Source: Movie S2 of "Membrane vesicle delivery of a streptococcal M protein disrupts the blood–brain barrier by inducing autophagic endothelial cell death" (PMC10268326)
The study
The authors work on Streptococcus equi subsp. zooepidemicus, a bacterium that causes meningitis, and ask how its M protein, SzM, affects the endothelial cells that form the blood-brain barrier. They use cultured human brain microvascular endothelial cells (hBMECs) and mice.

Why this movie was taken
It belongs to a transfection experiment that puts SzM directly inside host cells. This is the control: hBMECs transfected with a plasmid expressing green fluorescent protein (GFP) alone, without SzM. The companion movie shows cells expressing SzM fused to GFP. Green is GFP, reporting plasmid expression; the grey image appears to be transmitted light. Single panel, live-cell imaging, 37 frames. The printed clock (rotated sideways) runs from 00:00:00 to 06:00:00, read as 6 h, so about 10 min per frame if evenly spaced. Which hours after transfection this covers is not stated for the movie. Scale bar 10 µm.

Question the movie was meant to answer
How do the shape, GFP signal and condition of an hBMEC expressing GFP alone behave over the recording?

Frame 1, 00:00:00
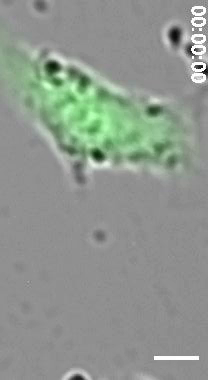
The system is a human brain microvascular endothelial cell, the type that lines brain capillaries and, joined to its neighbours by tight junctions, forms the blood-brain barrier. This one has no neighbour touching it in view, so the movie can report on the health and shape of a single cell but not on barrier function. It carries a plasmid that makes GFP alone, a small, soluble protein with no known target in human cells. In other cells GFP diffuses freely in cytosol and nucleus and passes nuclear pores in both directions [PMC5388937]. As the control, it tests whether transfection, GFP and hours of imaging are tolerated, so that changes in cells making SzM-GFP can be credited to SzM.

At the start the cell is alive by appearance: it lies spread and elongated, with about 50 µm of it in view before one end runs out of the field, and its thin margins imply attachment to the substrate. GFP fills the body, so the plasma membrane is probably holding in soluble protein. The signal is strongest over the middle, most likely because the cell is thickest there around the nucleus, although no nuclear outline is clear. Dark granules near the edges could be vesicles, lipid droplets or adhering transfection complexes. A short stub on one flank, with little GFP, may be a protrusion or attached debris.

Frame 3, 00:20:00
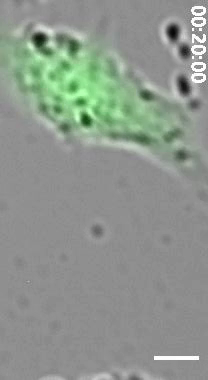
The endothelial cell is migrating and reshaping, which needs working actomyosin, turnover of its adhesions and ATP. Its central body travels roughly 6 to 7 µm in 20 minutes, mostly in the first 10. A particle on the bare substrate nearby shifts only about 1 µm, so stage drift explains little of this. The opposite end does not follow: it lengthens from a blunt edge into a thin taper. It is probably spreading or still anchored there while the body is pulled forward, so the cell stretches without detaching.

The flank stub shortens and is drawn into the margin, leaving a smooth concave edge like one under cortical tension. That makes a retracting protrusion more likely than loose debris. The larger granules travel with the cell, so they are inside it or firmly attached. Smaller dark granules, probably vesicles or other organelles, dot the body in transmitted light about as densely as before; the GFP over them is not measurably weaker, so the movie does not show that they exclude it. GFP stays in the cell, with no rounding or blebbing.

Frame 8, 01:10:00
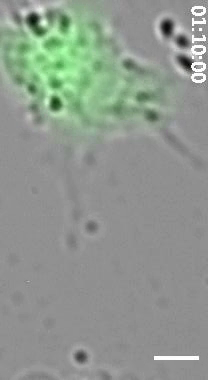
The endothelial cell lets go of its stretched rear, as expected once the body's pull exceeds adhesion there. The body moves fastest in the first 30 minutes, then slows. The taper collapses between 00:50 and 01:00, leaving a thin strand from the rear corner, probably a retraction fibre still anchored at its far end. Actomyosin contraction and adhesion release would explain this.

The free flank then changes from a taut, concave edge to a soft bulge of faint GFP, suggesting that cytoplasm is spreading into a thin margin. By 01:10 the large granule beside it has turned back and moved about 2 µm toward the bulge, so the pull on the body is already changing direction. A faint process about 20 µm long, with little visible GFP, now reaches out below the bulge; it could be a slender protrusion or a strand coming into focus.

A smooth, granule-free area toward the rear is now clearer. Its GFP is only about 60% of the peak. Soluble GFP enters nuclei, so a thick nucleus should not look so dim, and thin, organelle-poor cytoplasm is the likelier reading. The cell is compacting without blebbing or losing GFP, so this looks like remodelling rather than death.

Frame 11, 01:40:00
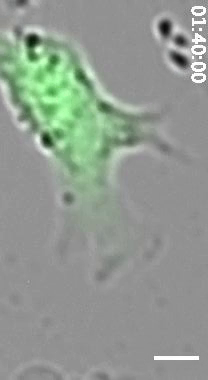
The endothelial cell has turned: the flank that was bulging is now its front. The faint process noted at 01:10 was a real protrusion. Its tip advances only modestly, while thin cytoplasm fills in around and beside it to form a broad lamella. A particle that had lain still on the substrate beside the process is swept about 6 µm toward the cell body by 01:20 and 2 to 3 µm more by 01:40. The young lamella has probably caught it and carried it rearward, as expected of adhesive contacts coupled to retrograde actin flow. Faint GFP spreads far into the sheet by 01:40, as expected of soluble protein entering with cytoplasm. Rac- and Arp2/3-driven actin assembly probably builds the sheet, and the dark folds at its margin may be ruffles.

The body follows, its flank granule moving about 8 µm toward the sheet in 30 minutes and its rearmost one about 5 µm. Behind, the opposite margin withdraws, leaving a strand at 01:30 and a clean edge by 01:40. The old rear corner is now a side tail with forked, probably still anchored fibres between taut, concave edges.

The narrower body looks brighter while its total GFP in view stays level, so thickening explains this better than new GFP. Repolarising this way argues for a healthy, motile control cell.

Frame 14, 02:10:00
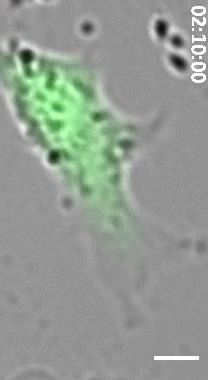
The endothelial cell keeps the polarity it set up at the last turn but moves more slowly, narrowing its front as it settles an axis. The large granules advance only about 4 µm in 30 minutes, roughly half the flank granule's earlier rate. The broad lamella does not persist: one edge withdraws past the captured particle, which now holds still beside the flank. The opposite corner draws out by 01:50 into a thin strand, which still runs toward the field edge at 02:10 with dark beads along it, so this side has not yet let go. Between them remains a tapered process reaching about 10 µm further. GFP and small granules move into its base while its tip stays nearly GFP-free, so it is probably very thin.

The side tail meanwhile shortens, its forked fibres reduced to a faint remnant and its granules gathered at the stump. Adhesions are probably releasing as actomyosin contracts. A small GFP-containing corner also spreads from the rear flank by 02:00, so protrusion is not confined to the front.

The body keeps its GFP without blebbing.

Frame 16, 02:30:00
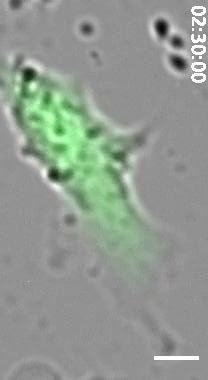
The endothelial cell keeps travelling along its new axis and again fills an existing extension with cytoplasm. Its large granules advance steadily, about 4 µm in 20 minutes, a little faster than in the previous interval. GFP moves forward into the front and makes it a fuller, parallel-sided lobe. Ahead of it, the nearly GFP-free process swings sideways by 02:20 and then reaches further, so its tip is probably weakly attached and probing; drifting particles nearby leave its exact end uncertain. A fine strand beside the front is clear at 02:20 and nearly lost by 02:30.

The rear corner that spread at 02:00 withdraws into a concave edge, consistent with actomyosin contraction. The side tail is less close to release than I suggested: it persists as a darker, thicker stump. On the opposite flank, the captured particle and a small knob both move forward with the body, the particle by about 4 µm, so the particle is held by the cell rather than by the substrate.

The area just behind the front lobe is smooth, with moderate GFP, as expected of cytoplasm that organelles have not yet entered. GFP retention without blebbing still indicates a viable control cell.

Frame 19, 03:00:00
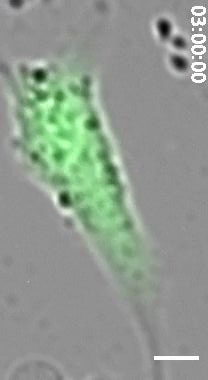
The endothelial cell finally releases its side tail and becomes a spindle on one long axis. The stump shortens by 02:40, merges into a rounded bulge by 02:50 and is gone by 03:00, leaving a straight, taut flank lined with granules. Adhesion loss followed by cortical actomyosin contraction probably explains this.

The leading process elongates and thickens, running out of the field by 02:50, so it is now well established. GFP stays mostly in its tapering base, as expected if the process is very thin. A large flank granule advances about 6 µm, but the rearmost one mainly shifts sideways: the rear swings into line rather than following. It also leaves a strand behind, and by 03:00 a faint GFP-containing protrusion spreads from the rear edge, so the cell is extending at both ends.

Granules now dot the formerly smooth front, so organelles are probably following the cytoplasm into it, though focus may contribute. GFP retention still indicates an intact cell.

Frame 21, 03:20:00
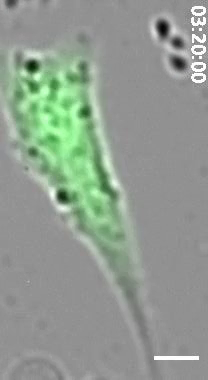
The endothelial cell stops advancing, and the granules of its rear half begin to move away from the front. Two large ones move about 3 µm over the 20 minutes, the one on the flank from the start and the rearmost mainly after 03:10, while the one on the mid-flank moves less than 1 µm. The body is therefore being stretched, not sliding as a unit. At the front, the lobe narrows and GFP withdraws from its outer margin, leaving a slim taper that still runs out of the field. So the leading process is less committed than I suggested: it may stay anchored and become a tail.

At the rear, the faint GFP margin swells by 03:10, when a strand extends beyond it, then partly recedes. By 03:20 thin, GFP-containing cytoplasm spreads along the adjoining flank instead. Competing protrusive zones, probably Rac-driven, could explain this tug-of-war. The other flank grows smoothly concave, with granules aligned into a dark band, consistent with cortical tension. GFP stays in, with no blebbing.

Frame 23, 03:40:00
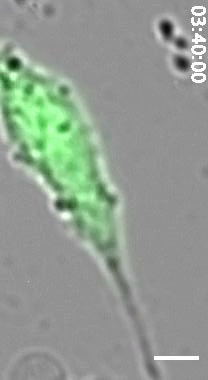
The endothelial cell swings its former rear half sideways, toward the flank where thin cytoplasm was spreading at 03:20, and reaches out of the field on that side. Its end granule moves about 4 µm that way and another in the rear half about 5 to 6 µm, while mid-body granules shift 2 µm or less. The movement is therefore a pivot, which corrects my reading of a backward shift. The opposite rear corner loses its faint GFP margin by 03:30 and becomes a smooth, slanted edge, as expected if contraction withdraws the losing protrusion.

The old leading process thins steadily into a narrow cord that is darker and nearly GFP-free, while the GFP-filled cytoplasm retreats several micrometres to an abrupt shoulder. This supports its conversion to a tail, probably held by distant adhesions out of view. The body looks fuller and brighter, more likely from thickening than from new GFP. A granule-bearing knob now juts from the advancing flank, but there is no spreading blebbing or GFP loss.

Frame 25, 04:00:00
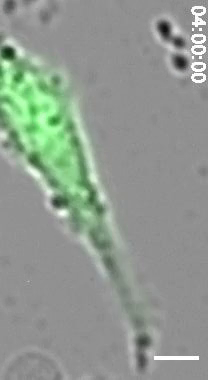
The endothelial cell appears to have lost the far hold of its tail. The cord still runs out of the field at 03:50, but by 04:00 it ends within view as a blunt tip carrying two dark granules, probably swept inward as the tail recoiled. A strand too fine to see could still anchor it. This supports the earlier reading that the old leading process had become a tail. Adhesion release followed by elastic and actomyosin recoil would shorten it and widen its shaft, as seen.

Faint GFP now reaches along the tail, and a thin veil flanks its outer part, so cytoplasm is re-entering and some local spreading is possible. The abrupt shoulder becomes a longer taper.

The body continues sideways out of view more slowly, its granules moving 2 to 3 µm, while the mid-flank granule hardly moves. The opposite flank draws in straight, probably under cortical tension. The visible body keeps its GFP, and the earlier knob travels with it without growing into a bleb.

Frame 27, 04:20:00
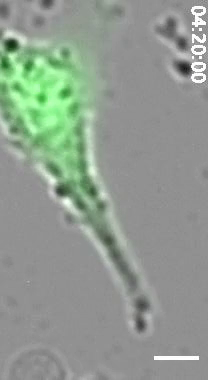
The endothelial cell withdraws its tail and starts a new front on the flank I described as drawing in. The tail tip and its two granules recoil about 5 µm by 04:10 and another 3 µm by 04:20. This favours release of the distant hold, with elastic and actomyosin recoil slowing as tension falls. The faint veil beside the shaft disappears, so the spreading I suggested there was not sustained.

Granules in the forward body travel 6 to 7 µm away from the tail, against about 3 µm on the mid-flank and 2 µm at the far corner, so the body both advances and swings off its earlier sideways course. Between 04:10 and 04:20 the crisp shoulder margin dissolves into very faint GFP reaching toward the field edge. Cytoplasm is probably filling a thin lamella, perhaps Rac- and Arp2/3-driven, as in the 01:40 turn. GFP leakage seems unlikely, because the body stays bright without blebbing, though some haze may be defocus.

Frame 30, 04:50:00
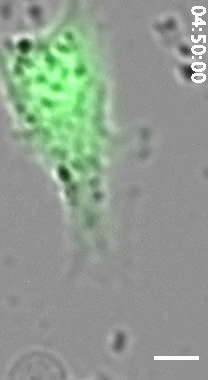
The endothelial cell finishes pulling in its tail, then spreads again from the stump. The end of the shaft draws back about 10 µm by 04:30, faster than in the preceding intervals, so a residual anchor probably gave way and actomyosin contraction emptied the shaft into the body. The two granules that capped it do not follow: a paired dark object about 4 to 5 µm long lies beyond the retracted end, near the old tip position. They were probably shed as the tail pulled free, either as a fragment of the cell or as adhering debris, rather than swept inward as I suggested.

By 04:40 the blunt stump has widened and thinned, and by 04:50 it is a faint, ragged fan containing GFP, suggesting renewed actin-driven protrusion once tension was lost.

At the opposite end, GFP persists in the thin extension leaving the field, confirming the new lamella. Body granules move about 3 to 6 µm, those nearer the tail toward the extension and the far-corner one back into view. The near flank softens, with a fine wisp toward a nearby particle. Bright GFP and no blebbing indicate an intact, motile control cell.

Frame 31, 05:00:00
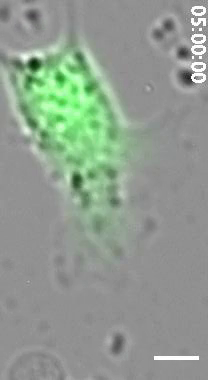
The endothelial cell reverses direction again: the fan that grew from the tail stump now appears to be its front, and the opposite end becomes the rear. Granules throughout the body move toward the fan, those at the new rear by about 4 to 5 µm and the mid-flank one by about 3 µm, while a free particle beyond the fan barely shifts. The rear is therefore closing on the middle, as expected if actomyosin contracts behind the body.

The GFP-containing extension I called a confirmed lamella has collapsed to a thin, nearly GFP-free strand. With a second strand at the other corner, it frames a concave rear edge, probably under tension between lingering adhesions.

Ahead, the fan widens into a thin sheet. Faint GFP also spreads from the near flank around the earlier wisp, so actin-driven protrusion probably operates at two sites. The body remains bright without blebbing, supporting an intact control cell that still repolarises after five hours.

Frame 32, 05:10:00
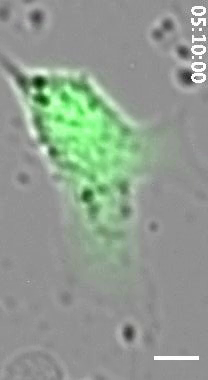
The endothelial cell commits to the reversal, and its body now moves forward nearly as a unit. Granules at the rear, mid-flank and base of the fan all advance about 3 to 5 µm in ten minutes, so the middle is keeping pace with the rear instead of being compressed by it. Their path is diagonal, between the two protruding zones, suggesting that both pull on the body.

The rear loses one of its two strands, probably through adhesion release. The remaining corner draws out into a thicker, nearly GFP-free tail that still leaves the field, as expected if it alone now carries the load. The edge between them goes from concave to almost straight.

Ahead, the ragged fan becomes a broader, smoother sheet, with faint GFP reaching several micrometres further. The flank sheet also extends and gains GFP, strengthening the case for protrusion there. Rac- and Arp2/3-driven actin assembly probably supports both. The body stays bright, without blebbing.

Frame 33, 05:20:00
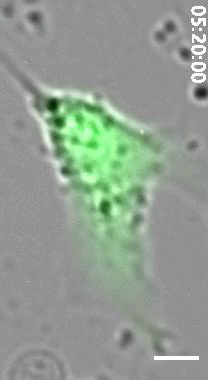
The endothelial cell accelerates along its reversed path and reshapes its front, turning the broad fan I described at 05:10 into a narrow, forked process. Rear granules advance about 6 µm in ten minutes, against roughly 3 to 5 µm at the fan base, so the rear is again gaining on the front, as expected if actomyosin contracts behind the body. The single tail lengthens and thins into a straight cord still leaving the field; it is probably stretched from a distant adhesion that has not let go.

Ahead, one side of the fan withdraws while GFP concentrates along the other, which tapers to a dark, two-pronged tip with little GFP. A faint line lay near there before, so the prongs may be an existing thin strand now filling or coming into focus.

The flank sheet widens too, its faint GFP reaching toward the field edge, so both protrusions remain in competition. GFP stays in the body, with no blebbing.

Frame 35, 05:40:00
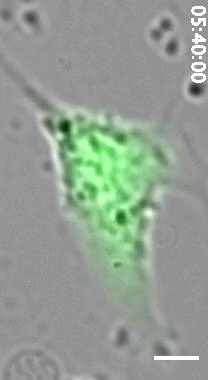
The endothelial cell slows and steers toward its flank protrusion, while the narrow front stops gaining ground. The rear granule advances about 4 µm in the first ten minutes but roughly half that in the next, and the mid-flank granule also slows a little and tracks more sideways. The body widens into a triangle as brighter GFP fills the flank corner. The fainter GFP beyond that corner recedes by 05:40, so cytoplasm is probably consolidating at its base rather than spreading further.

In the front lobe, one side keeps withdrawing, leaving a smooth wedge with GFP closer to its tip. The forked shaft fades, but dark spots persist where its two prongs ended, so the process has probably thinned or left focus rather than detached. The paired object shed from the old tail lies several micrometres to the side and is separate from the fork.

The tail still holds, its base drawn out and broadened, perhaps braking the cell. More elongated dark shapes appear in the body, either organelles or a focus change. GFP retention without blebbing still indicates an intact cell.

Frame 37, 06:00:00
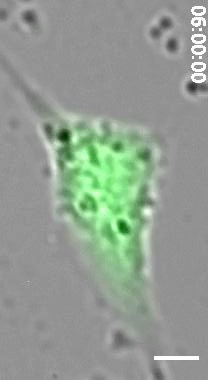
The endothelial cell abandons its flank protrusion and settles on the narrow front. The flank corner loses its faint GFP fringe by 05:50 and is nearly straight by 06:00, so the consolidation I suggested there was the start of withdrawal. A granule in that corner is drawn inward about 3 µm. Granules elsewhere first drift toward the flank, then swing back, while advancing only about 2 µm overall, as expected when one of two competing pulls is lost.

In the front lobe the free margin keeps retracting, while GFP brightens at its base and a thin, nearly GFP-free process continues beyond it toward the field edge. A dark spot like the one at the prong's end now lies about 5 µm further out, so the process has probably resumed its advance. The tail still holds and probably resists the advance.

After six hours, this GFP-only cell remains attached, motile and GFP-filled, without obvious blebbing or rounding. It shows repeated repolarisation but no sign of death, though it is one cell.

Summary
This lone brain endothelial cell moves by a cycle of protrusion, adhesion, contraction and release, probably driven by Rac/Arp2/3-dependent actin assembly and actomyosin. Its soluble GFP follows cytoplasm into new extensions and stays sparse in thin processes. Early on, the body advances while the stretched rear holds, until the rear collapses at 00:50–01:00. By 01:40 the cell has turned, filling a broad lamella that sweeps a substrate particle about 8 µm toward the body; the lamella narrows by 02:10. The cell loses its side tail and becomes a spindle with a long leading process by 03:00. After 03:00 it stops advancing and pivots; by 03:40 the old leading process is a GFP-poor cord acting as a tail. That tail shortens from 04:00; between 04:20 and 04:30 its shaft recoils about 10 µm and leaves two beads behind. Its stump spreads into a fan by 04:50, and the cell reverses toward it by 05:00–05:10. A competing flank protrusion withdraws by 06:00, leaving a narrow front and a tail that still holds.

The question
The GFP-only cell changes shape repeatedly, from elongated (00:00) to compact (01:20), lamella-bearing (01:40), spindle with cord (03:40), fan-fronted (05:00) and tailed wedge (06:00). GFP fills the body throughout, with no sudden loss. Total GFP rises about 40% between 02:20 and 05:00, times when the GFP-filled body lies wholly in view, then falls slightly. Compaction alone should not raise the total, so continued expression probably contributes, though display scaling and focus are uncontrolled. The cell stays attached and motile, without obvious rounding, blebbing or lysis, so these shape changes look like migration rather than injury. In the companion movie, the SzM-GFP cell stays spread until 03:20, then by 03:30 is rounded and covered in blebs, which persist to 06:00. The control therefore shows that GFP and similar imaging need not cause such collapse. But each movie shows one cell, without a death marker, and neither tests barrier function.

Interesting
First, a retracted tail became a front (04:30–05:10). Cells confined to narrow lanes also compact, then build a new lamellipodium at the opposite side [PMC7153896], but here no barrier is visible. Release of tension may permit local actin assembly, or the stump may retain polarity cues. The sequence is fairly certain, the cause is not. Cutting tails by laser while imaging Rac and myosin reporters would test it.

Second, two beads, each roughly 2 µm, capped the tail from 04:00 and stayed outside the cell after it recoiled. Migrasomes, vesicles of about 0.5–3 µm, form at tips or junctions of retraction fibres and are left behind by migrating cells [PMC11473597]. These could be such vesicles, a torn tail fragment, or adhering debris. That they were left behind is fairly certain, their identity is not. Tetraspanin and membrane labels would separate these.

Third, the cord at 03:40 is dark in transmitted light yet nearly GFP-free. It may simply hold little volume, or be packed with cytoskeleton that leaves little room for cytosol. The contrast is clear, the explanation uncertain. A membrane dye, a second soluble marker, and actin and tubulin labels could separate these.

